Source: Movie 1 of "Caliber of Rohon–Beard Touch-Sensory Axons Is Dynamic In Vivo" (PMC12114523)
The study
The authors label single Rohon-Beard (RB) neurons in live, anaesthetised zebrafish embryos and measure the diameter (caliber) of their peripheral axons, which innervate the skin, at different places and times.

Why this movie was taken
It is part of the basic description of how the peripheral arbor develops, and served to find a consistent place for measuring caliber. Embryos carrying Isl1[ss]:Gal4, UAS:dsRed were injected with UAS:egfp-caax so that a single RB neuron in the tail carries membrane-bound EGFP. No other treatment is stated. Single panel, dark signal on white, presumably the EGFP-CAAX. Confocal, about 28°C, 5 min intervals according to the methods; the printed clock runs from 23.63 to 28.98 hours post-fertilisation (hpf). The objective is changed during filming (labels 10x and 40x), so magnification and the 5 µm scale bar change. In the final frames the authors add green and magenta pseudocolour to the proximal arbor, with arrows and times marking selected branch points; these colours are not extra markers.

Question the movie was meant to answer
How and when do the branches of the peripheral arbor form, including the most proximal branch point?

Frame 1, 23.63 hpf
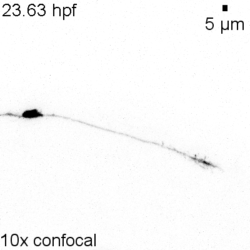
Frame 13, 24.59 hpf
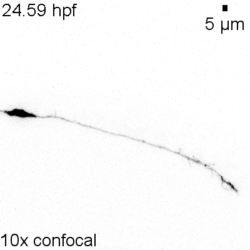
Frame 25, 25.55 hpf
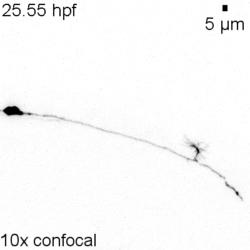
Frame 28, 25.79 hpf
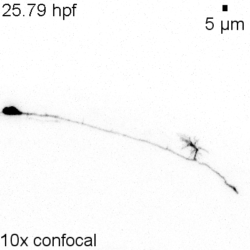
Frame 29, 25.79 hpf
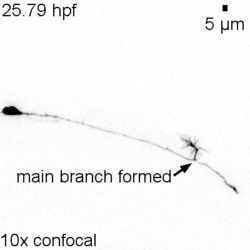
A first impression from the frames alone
The main branch sprouts about where the growth cone stood slowly advancing and bristling more than an hour earlier. Seen: at 23.63-23.79 hpf the growth cone with its filopodial cluster occupies about the same place in the field where, at 24.75-24.91, filopodia burst from both sides of the shaft and one becomes the main branch. The tip advanced little in those first frames. The longest-lived shaft filopodium lay elsewhere and was lost. Known: in cultured cortical axons, places where a growth cone paused can later give delayed interstitial branches. Inference: the paused growth cone left a cytoskeletal or adhesive mark here. This would explain site choice better than filopodium persistence does. Stage or tissue drift could make the match accidental.

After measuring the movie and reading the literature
Branch site matches old growth-cone position only loosely
In one touch neuron, the main branch sprouts from shaft that the advancing axon tip had occupied about an hour earlier, but the body of the tip was not paused there, and the sprout may simply be the skin axon leaving a spinal-cord axon, a known kind of event.

The first reader proposed that this Rohon-Beard neuron's main branch sprouts where its growth cone had paused an hour earlier. The decisive tests, tissue registration and many neurons, could not be run: background registration failed, the other three movies show no outgrowth, and n is 1.

The coincidence of place is real but loose. The branch base forms at lab x about 192. In frames 1-4 the bright cone covered about x 191-219, so the base lies under its trailing edge, 12-22 px behind the core. Measured along the axon from the soma, the offset is 0-10 px, because the soma slides 13 px away meanwhile. Both fit within one cone length of about 22 px.

The pause is not supported. The cone's core moved 2.97 px per frame in frames 1-5 and 2.86 in frames 5-12. The foremost tip was slower early, 1.71 against 3.43, as were soma-relative speeds, so the reader's 'advanced little' has some basis. A stronger slowdown came at frames 13-28 near x 237, and no branch was seen there by 26.40 hpf, though coverage is short. Since every shaft point was once under the cone, and filming began here, overlap carries little weight.

What is seen at the site: filopodia vanish from x 188-212 in frames 6-8, return from frame 9, strengthen in frames 14-16, and one becomes the branch. Filopodia elsewhere were lost. What selects the site is untested.

The setting is probably misread. Fig 1A draws central processes on both sides of the soma with the peripheral axon rising from one, and the Fig 1D legend has the primary branch running from spinal cord to skin. The filmed shaft roughly follows the dorsal outline, its soma-relative speed resembles published central axons, and the later arbor crosses over it. I infer, without a depth marker, that it is the descending central axon and the 'main branch' is the peripheral axon starting out. Andersen et al., the nearest paper opened, report that in 60% of 47 cells, with protrusive activity first and exit mostly at somite boundaries. Against this, the site lies about nine soma lengths from the soma, where they found a mean of about one cell diameter. That distance is all that is left as new.

The pause idea is already in print for cortical axons, in a paper I could not open. The source paper reports collateral sprouting in 10 of 10 cells but not growth-cone history; Figs 2, 3 and 6 add nothing on it.

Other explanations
1. Pause-marked site (the reader's view), about 6%. For: place agrees within a cone length; re-bristling about 1 h later; tip slower early. Against: core speed unchanged (2.97 versus 2.86 px/frame); left-censored record; about 13 px registration uncertainty; of 2 slow places, the stronger slowdown near x 237 gave no branch seen up to 26.40 hpf, though its tip then leaves or sits at the field edge.
2. Environmental exit point such as a somite boundary, about 45% as the cause of site choice; compatible with the best reading. For: 67% of RB peripheral axons exit there (n = 36). Against: somites not visible here, untested.
3. Distance from the tip, or chance among competing filopodia, about 35%. For: filopodia over about x 188-212 before one wins. Against: no replicate.
4. True interstitial branch of an already peripheral axon, about 20%. For: the task background and the reader call the shaft peripheral; the far distance from the soma. Against: layer, course and Fig 1A.
5. Drift making the match, about 15%, not excluded: the soma recedes 20 px over frames 1-28 while the branch base stays at x 192-195.

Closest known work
Nearest opened: PMC3121664 (Andersen et al. 2011; passages). RB central axons keep making filopodia and 'grow steadily, without substantial pausing'; the peripheral axon arises as a branch of a central axon in 60% of cells (n = 47); exit is at somite boundaries in 67%; protrusive activity and F-actin accumulation precede initiation. Same: a sprout with prior protrusion from a shaft. Left as new: only the distance, about nine soma lengths against a mean of about one cell diameter, in 1 neuron and if the shaft is central.
PMC9596160 (KLC4, 2022; passages): RB bifurcation and interstitial branching rates; no pause-site result in the passages read.
PMC3549987 (zebrafish motor axons; passages): collateral sites restricted by plexin A3 and turnout; different neuron.
PMC6793021 (Szebenyi et al. 1998): not openable; title only, from a reference list: interstitial branches develop from regions demarcated by the primary growth cone during pausing. This is the reader's idea, in print for cortical axons.

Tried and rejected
Background registration to tissue failed. Shaft cross-correlation gave broad peaks, too weak to track material points. Arc-length and lab measures were both kept, since neither is a tissue frame. My earlier comparison used lab x alone (2.7 versus 1.8 px/frame), which understates later speed because the cone turns ventrally; it is replaced by 2D speed. Branch origin from the filopodia at x 160-179 was rejected: they vanished. The automatic base finder was unreliable at frames 12-14 and ventrally after frame 22; only dorsal values from frame 15 were used. Side observation, not pursued: the process beyond the branch stalls, then seems to retract, from 52 px (about 65 µm) beyond the branch at frame 28 to a pale bulb about 57 px (about 12 µm at 40x, by eye) at frame 91; searching found no specific report.

